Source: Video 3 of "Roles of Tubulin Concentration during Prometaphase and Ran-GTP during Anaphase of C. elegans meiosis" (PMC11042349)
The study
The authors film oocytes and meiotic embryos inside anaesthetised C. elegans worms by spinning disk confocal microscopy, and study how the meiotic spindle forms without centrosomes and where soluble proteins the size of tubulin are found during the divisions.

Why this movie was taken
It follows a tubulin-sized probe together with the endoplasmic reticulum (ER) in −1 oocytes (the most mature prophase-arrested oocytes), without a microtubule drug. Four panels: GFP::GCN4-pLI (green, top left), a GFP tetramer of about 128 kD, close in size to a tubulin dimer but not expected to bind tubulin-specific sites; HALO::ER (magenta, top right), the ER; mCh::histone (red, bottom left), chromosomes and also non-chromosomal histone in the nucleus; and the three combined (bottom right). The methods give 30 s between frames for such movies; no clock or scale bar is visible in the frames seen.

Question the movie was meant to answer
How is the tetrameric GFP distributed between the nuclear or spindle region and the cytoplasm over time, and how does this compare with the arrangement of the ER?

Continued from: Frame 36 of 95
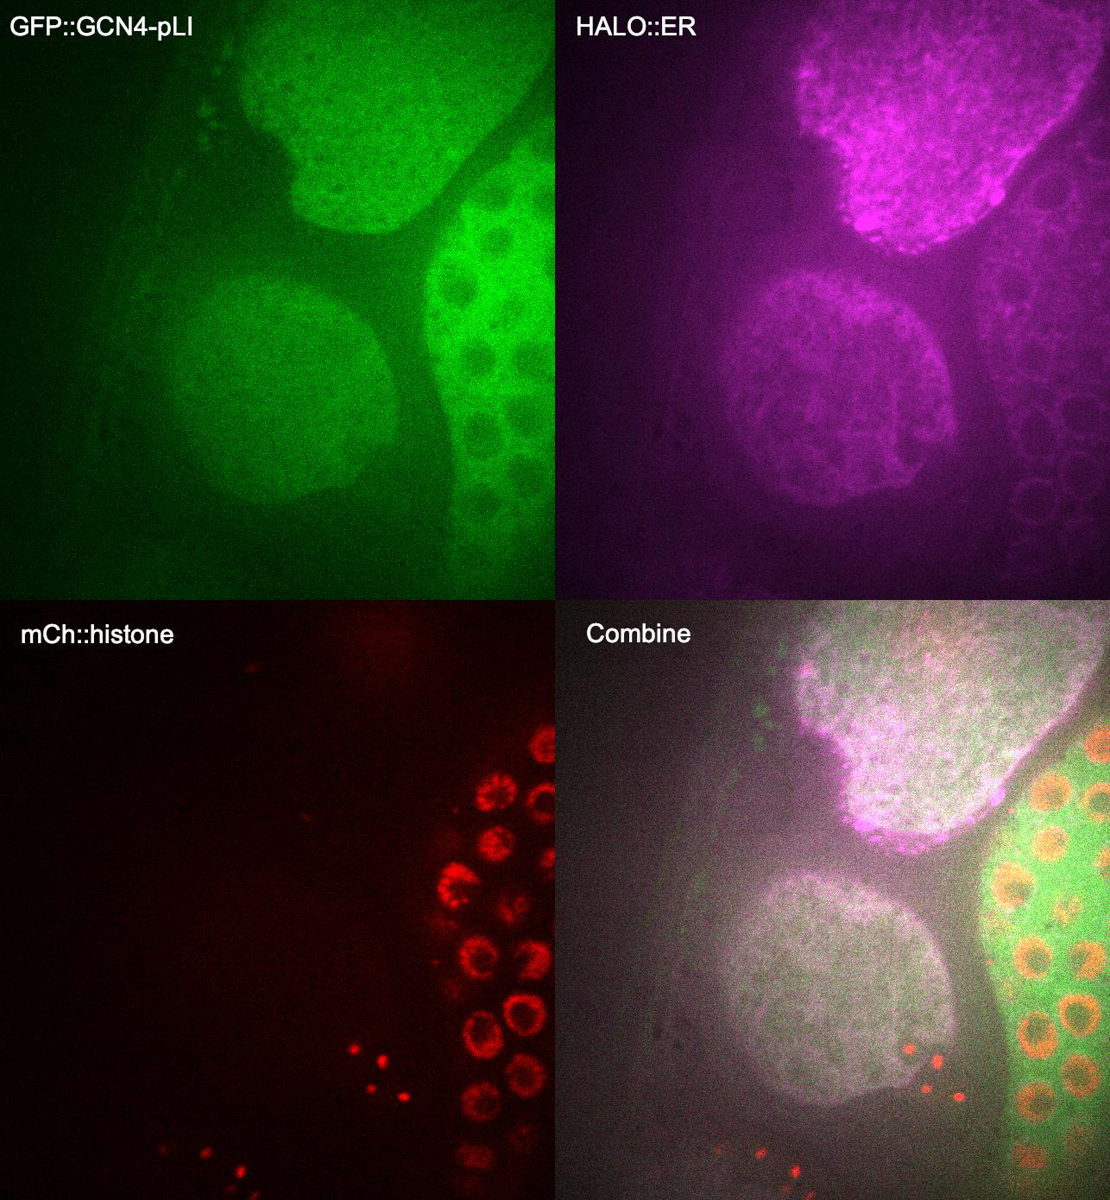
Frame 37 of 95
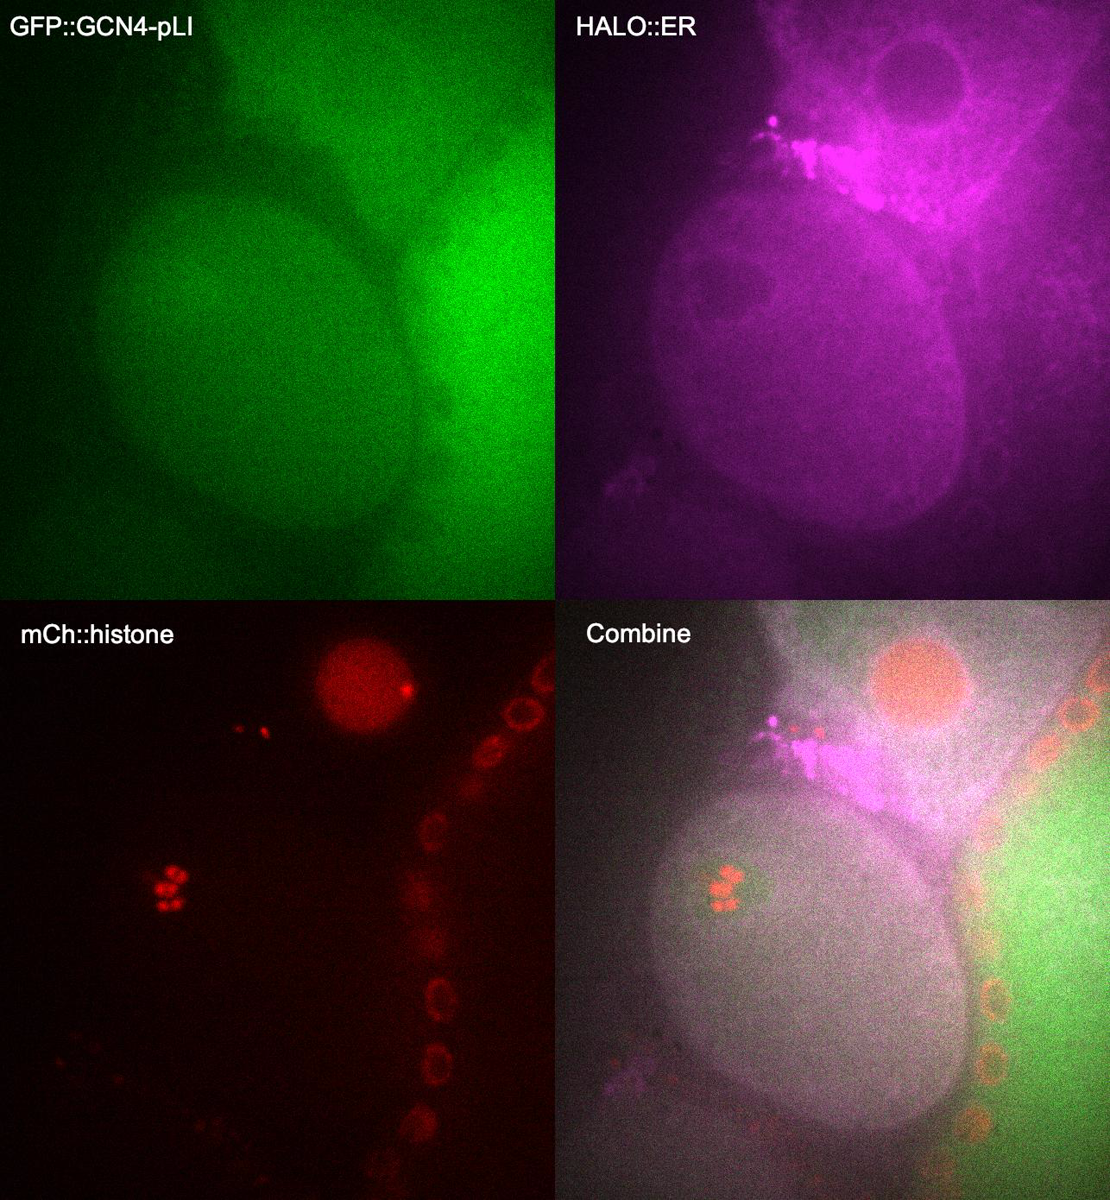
The −1 oocyte still holds the tetramer in an ER-poor space around its chromosomes, so ovulatory movement has not ended the enrichment. Back in the chromosome plane, about six rounded lobes form three stacked pairs near the oocyte's edge. Each pair is probably one bivalent seen side-on, so three of the six are in view and they already lie roughly parallel. This fits early ordering on an assembling acentrosomal spindle, although microtubules are unlabelled. The ER marker leaves an irregular zone around them with a patchy rim, where the tetramer is slightly brighter. This fits remnant membranes still excluding organelles and leaving more volume for soluble protein. The younger oocyte, still arrested, keeps a smooth envelope and abundant free histone.

The oocyte is now a smooth, larger oval close to its neighbour, with the chromosomes well off its centre toward the trailing side; the deeper section accounts for much of the larger profile. Histone spots now lie with ER-rich material behind the oocyte, and fainter ones lie near its far end. If these are sperm, the oocyte may have moved among them in the spermatheca, but entry remains unproven.

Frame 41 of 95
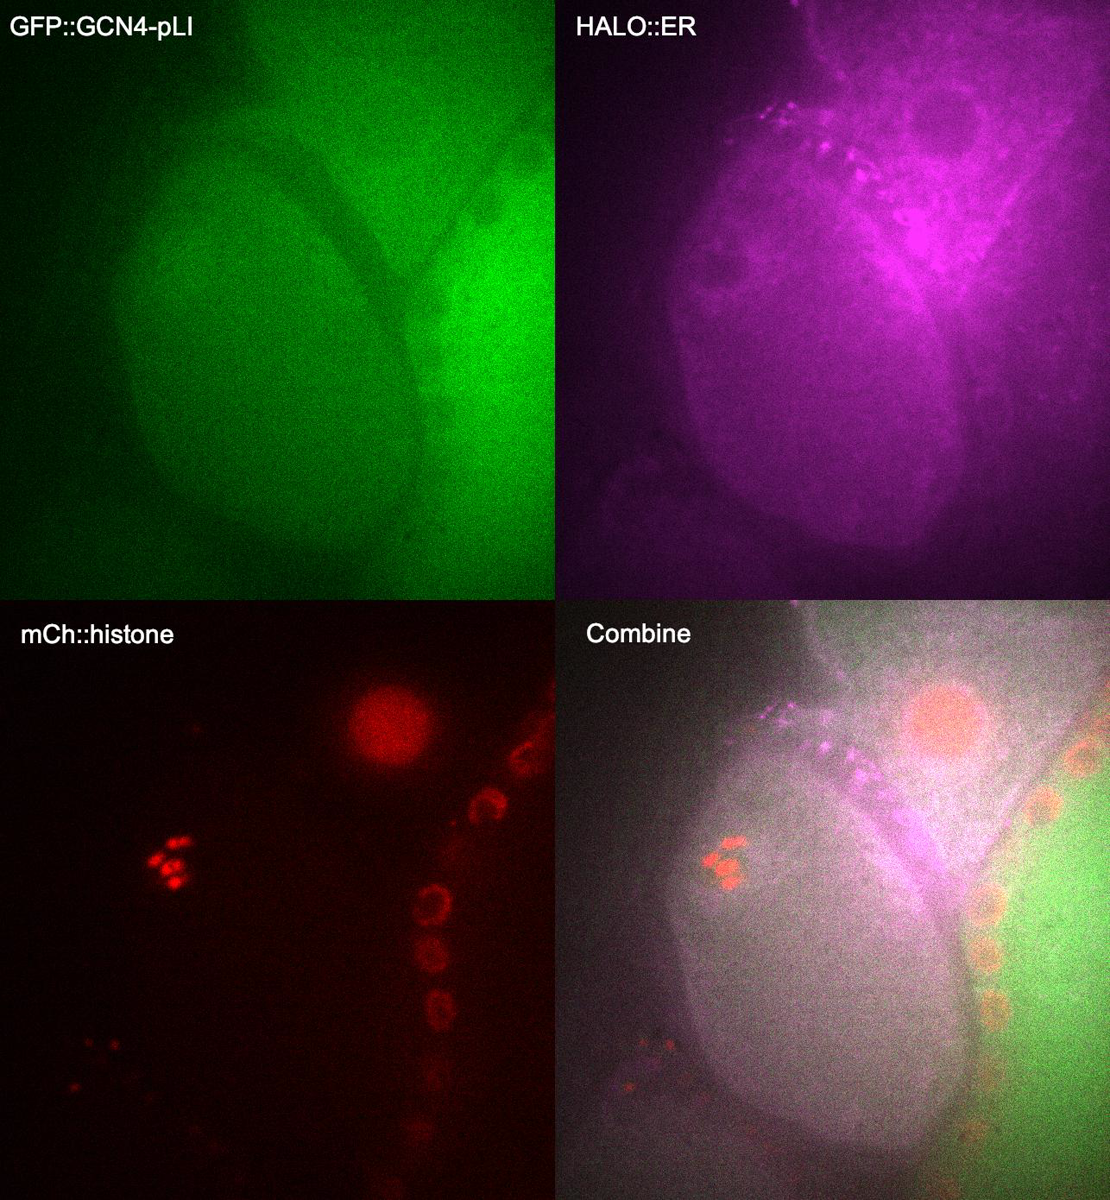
The −1 oocyte is drawing its ER-poor space in around the chromosomes as the surrounding gonad reshapes it. About four two-lobed bivalents are visible by the end; three lie roughly parallel and one sits tilted to the side, so the group is fanned out. This could reflect early spindle forces orienting bivalents, but no microtubules are labelled and motion during exposure could contribute. Only one bivalent is sharp midway, then the group returns, so that dip is a change of plane. The ER still leaves a small zone with a patchy rim around them, about a quarter to a third narrower than two minutes ago. The tetramer's slight excess there, several percent above the deeper ooplasm, changes little, so the smaller space is still excluding something.

In the last minute the oocyte's smooth oval becomes longer, flat-sided and angular, which suggests squeezing by neighbouring tissue during ovulation. The ER-rich material behind it spreads into a row of spots along a tetramer-poor seam, fitting a somatic layer stretched over the oocyte, though whether sheath or spermatheca is unproven.

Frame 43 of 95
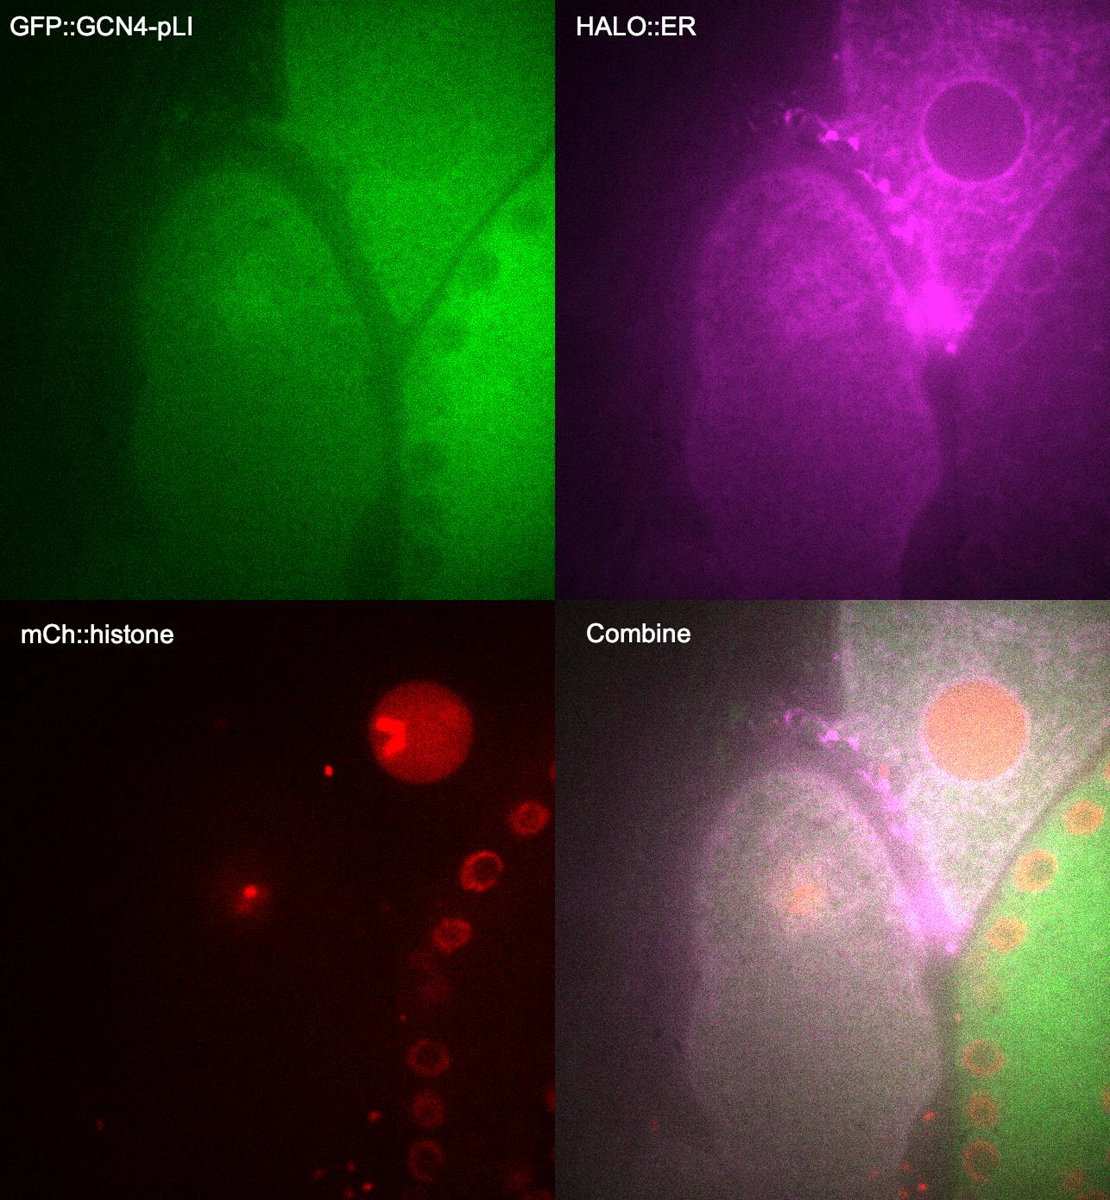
The −1 oocyte is being squeezed as it is probably ovulated: it stays a broad oval for the first half minute, then becomes narrower and develops a shallow waist at mid-length. Such a waist is expected where the spermathecal neck grips an oocyte passing through, but that wall is unlabelled and entry remains unproven. ER-marker-rich material also concentrates where the oocyte meets its younger neighbour and the distal germline, possibly bunched somatic tissue.

The focal plane shifts too, bringing the younger oocyte's intact envelope and bivalents into focus, so some of the shape change may be depth. The −1 chromosomes reduce to one sharp spot in a haze, which therefore does not show compaction or division. Around them, the ER-poor zone is no longer clearly resolved. The ER looks coarse and patchy, and the tetramer is weakly brighter over a diffuse region, consistent with lingering enrichment seen partly out of plane.

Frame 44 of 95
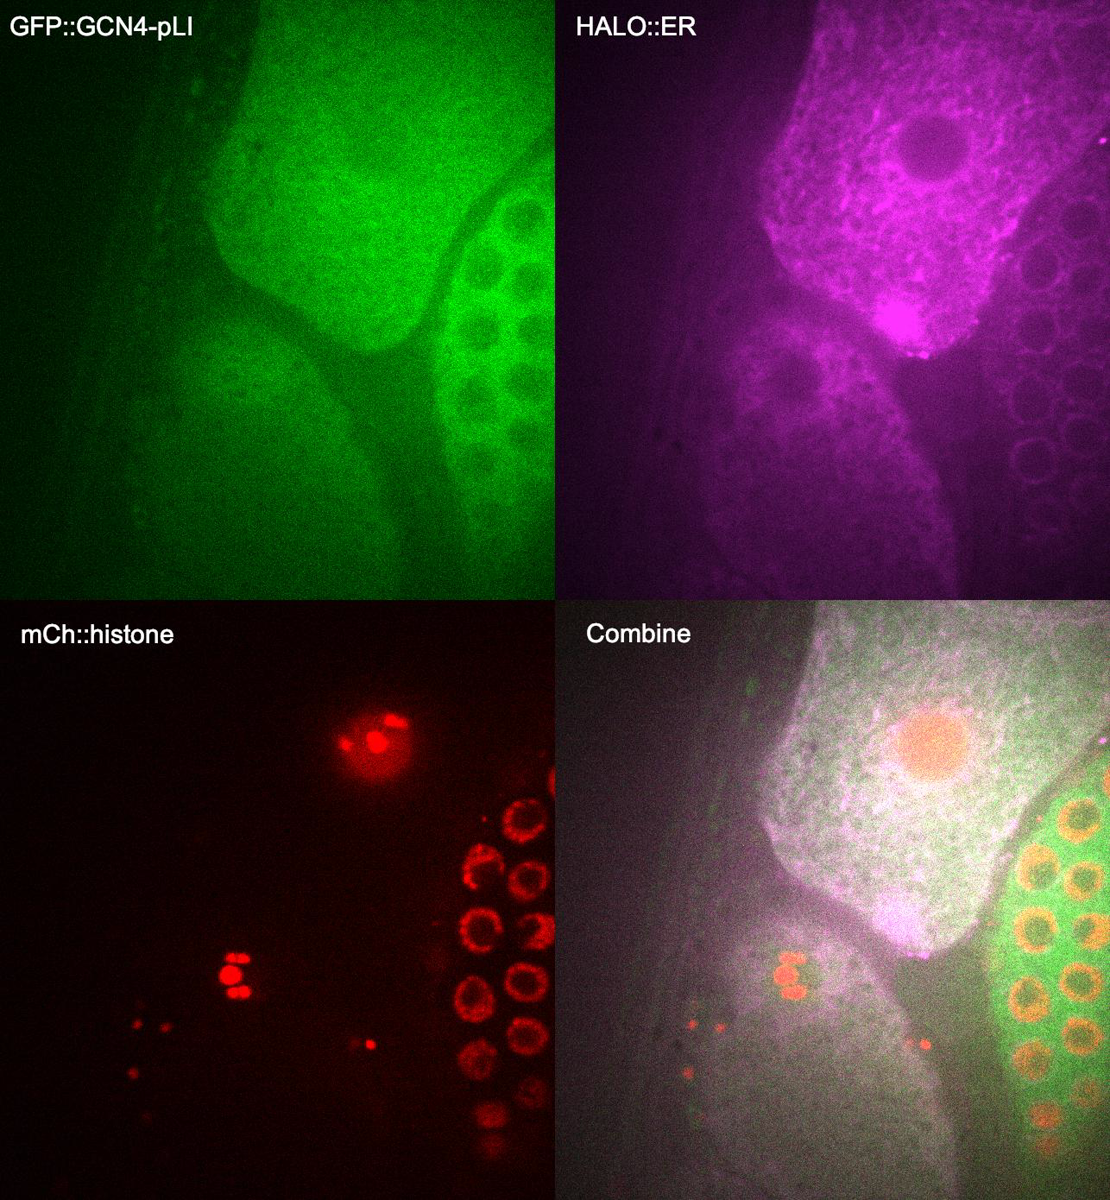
The −1 oocyte still keeps an ER-poor, tetramer-enriched compartment around its chromosomes as it probably moves further through ovulation. With the chromosomes back in focus, a rounded mass sits between two pairs of lobes. The pairs are probably bivalents seen side-on, and the central mass one seen end-on or several overlapping. This compact, more ordered arrangement fits alignment on an assembling acentrosomal spindle, but microtubules are unlabelled and separation of homologues is not shown. ER-marker-rich patches ring the clear zone, which holds slightly more tetramer than the surrounding ooplasm, supporting organelle exclusion without a smooth envelope. The previous loss of that zone was therefore mainly a change of plane.

The −1 chromosomes lie modestly farther from the younger oocyte's nucleus, and that oocyte's convex end now projects toward the space behind. Histone spots, probably sperm, flank the −1 oocyte, consistent with spermathecal entry but not proof. The waist is not evident, and refocusing prevents a clean measure of movement.

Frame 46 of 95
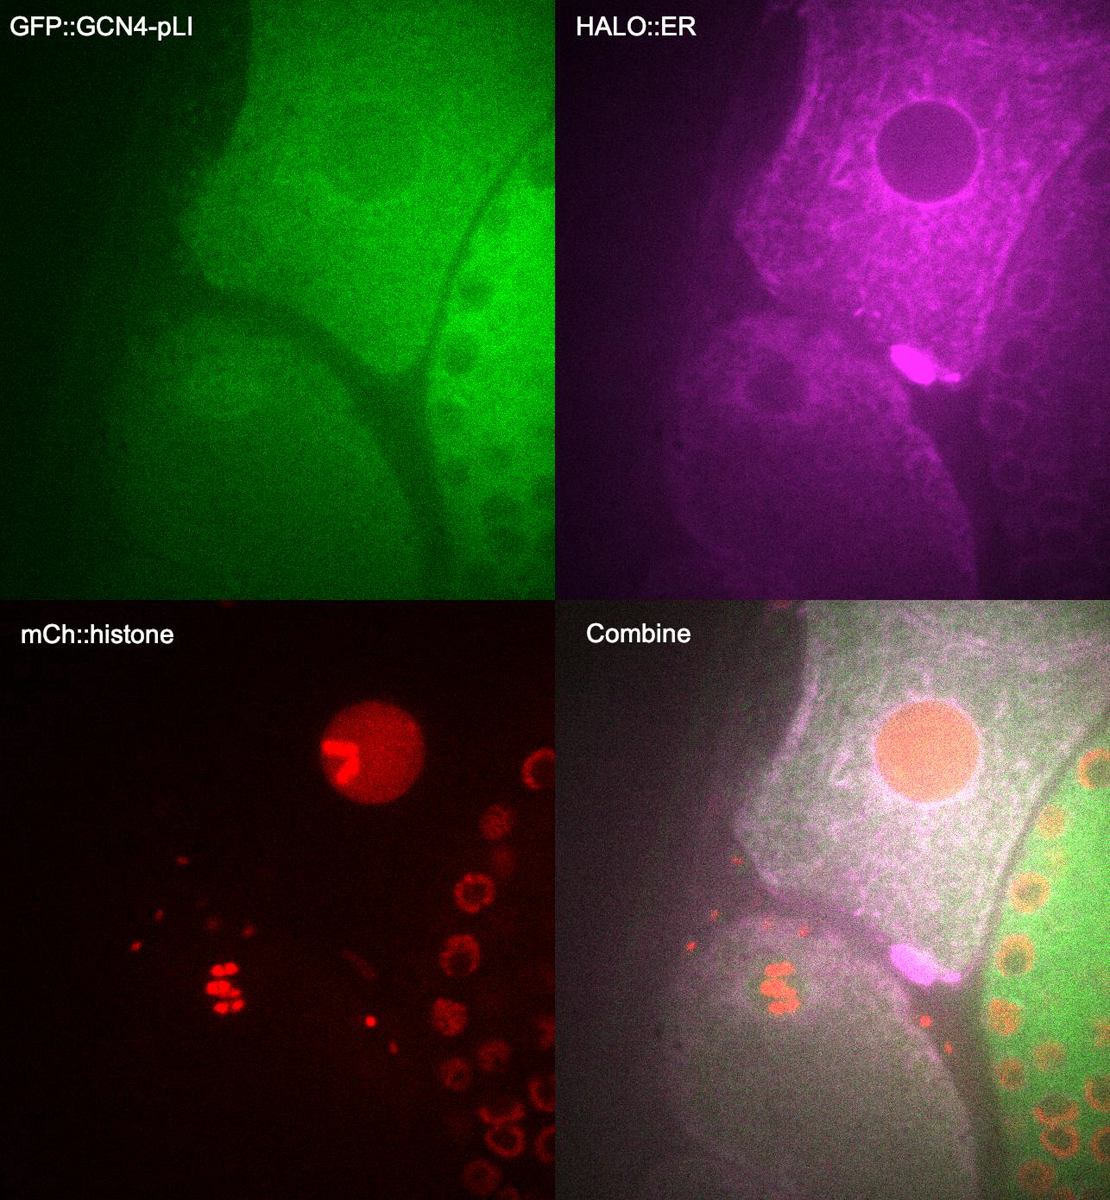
The −1 oocyte is bringing its bivalents into a more ordered array, probably as an acentrosomal spindle assembles. The rounded central mass now resolves into paired lobes, giving about three roughly parallel rows plus smaller overlapping pieces. This supports an overlap or end-on view earlier and fits bivalents seen side-on. The two-lobed shape is normal for a bivalent, so it does not show homologue separation. The upper pair fades midway and returns, which is a change of plane.

The ER marker still leaves a clear zone around the chromosomes, and the tetramer is weakly and diffusely brighter there. The younger oocyte serves as a control: its envelope is closed, free histone stays inside, and the tetramer is not enriched. Its larger profile is probably a section nearer the equator.

The −1 oocyte's near end becomes broadly rounded, and the younger oocyte's facing side becomes concave against it. Histone spots, probably sperm, now lie around that end and in the seam, strengthening but not proving spermathecal entry.

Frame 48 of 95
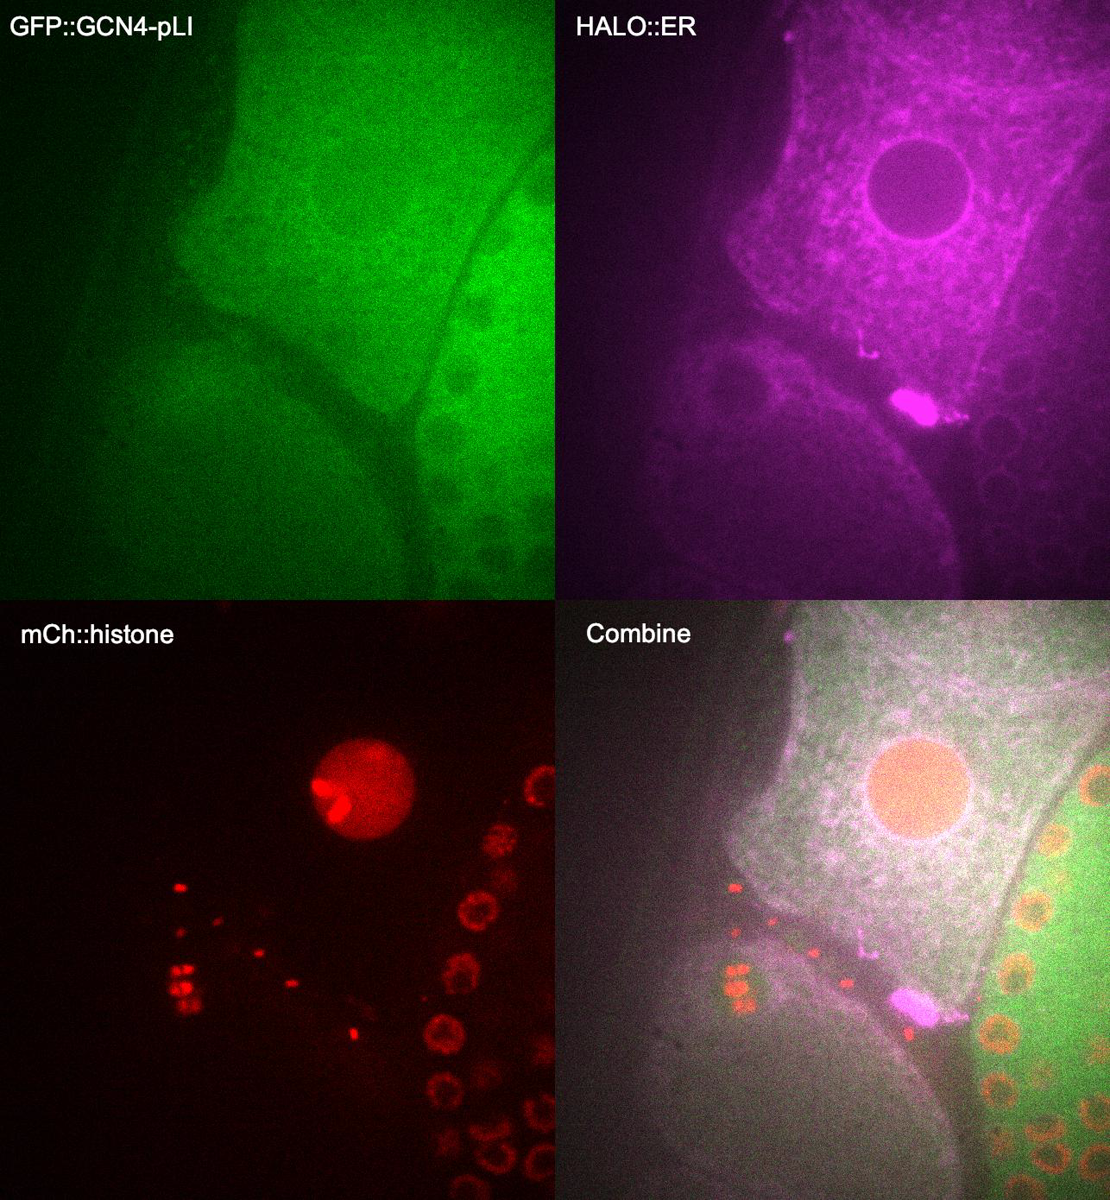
The −1 oocyte is carrying its chromosomes and their surrounding compartment along together, probably as spindle assembly continues. The ER-poor zone follows the bivalents away from the distal germline and keeps its patchy rim, while a faint, diffuse tetramer excess remains there. The compartment therefore seems to travel with the chromosomes, as expected if nearby membrane remnants keep organelles out. The group shifts farther than the oocyte's visible margin and now lies slightly nearer the edge facing the younger oocyte. In C. elegans, the meiotic spindle is known to move to the cortex, but cell rotation or a changing section could also explain this.

The bivalents now form three stacked pairs of lobes, with less overlap. This fits side-on alignment, not yet homologue separation.

The younger oocyte, its nuclear envelope still intact, moves toward the −1 oocyte. Histone spots between them become a clearer row along the tetramer-poor seam, consistent with sperm being displaced around an ovulating oocyte, though the spermathecal wall remains unlabelled.

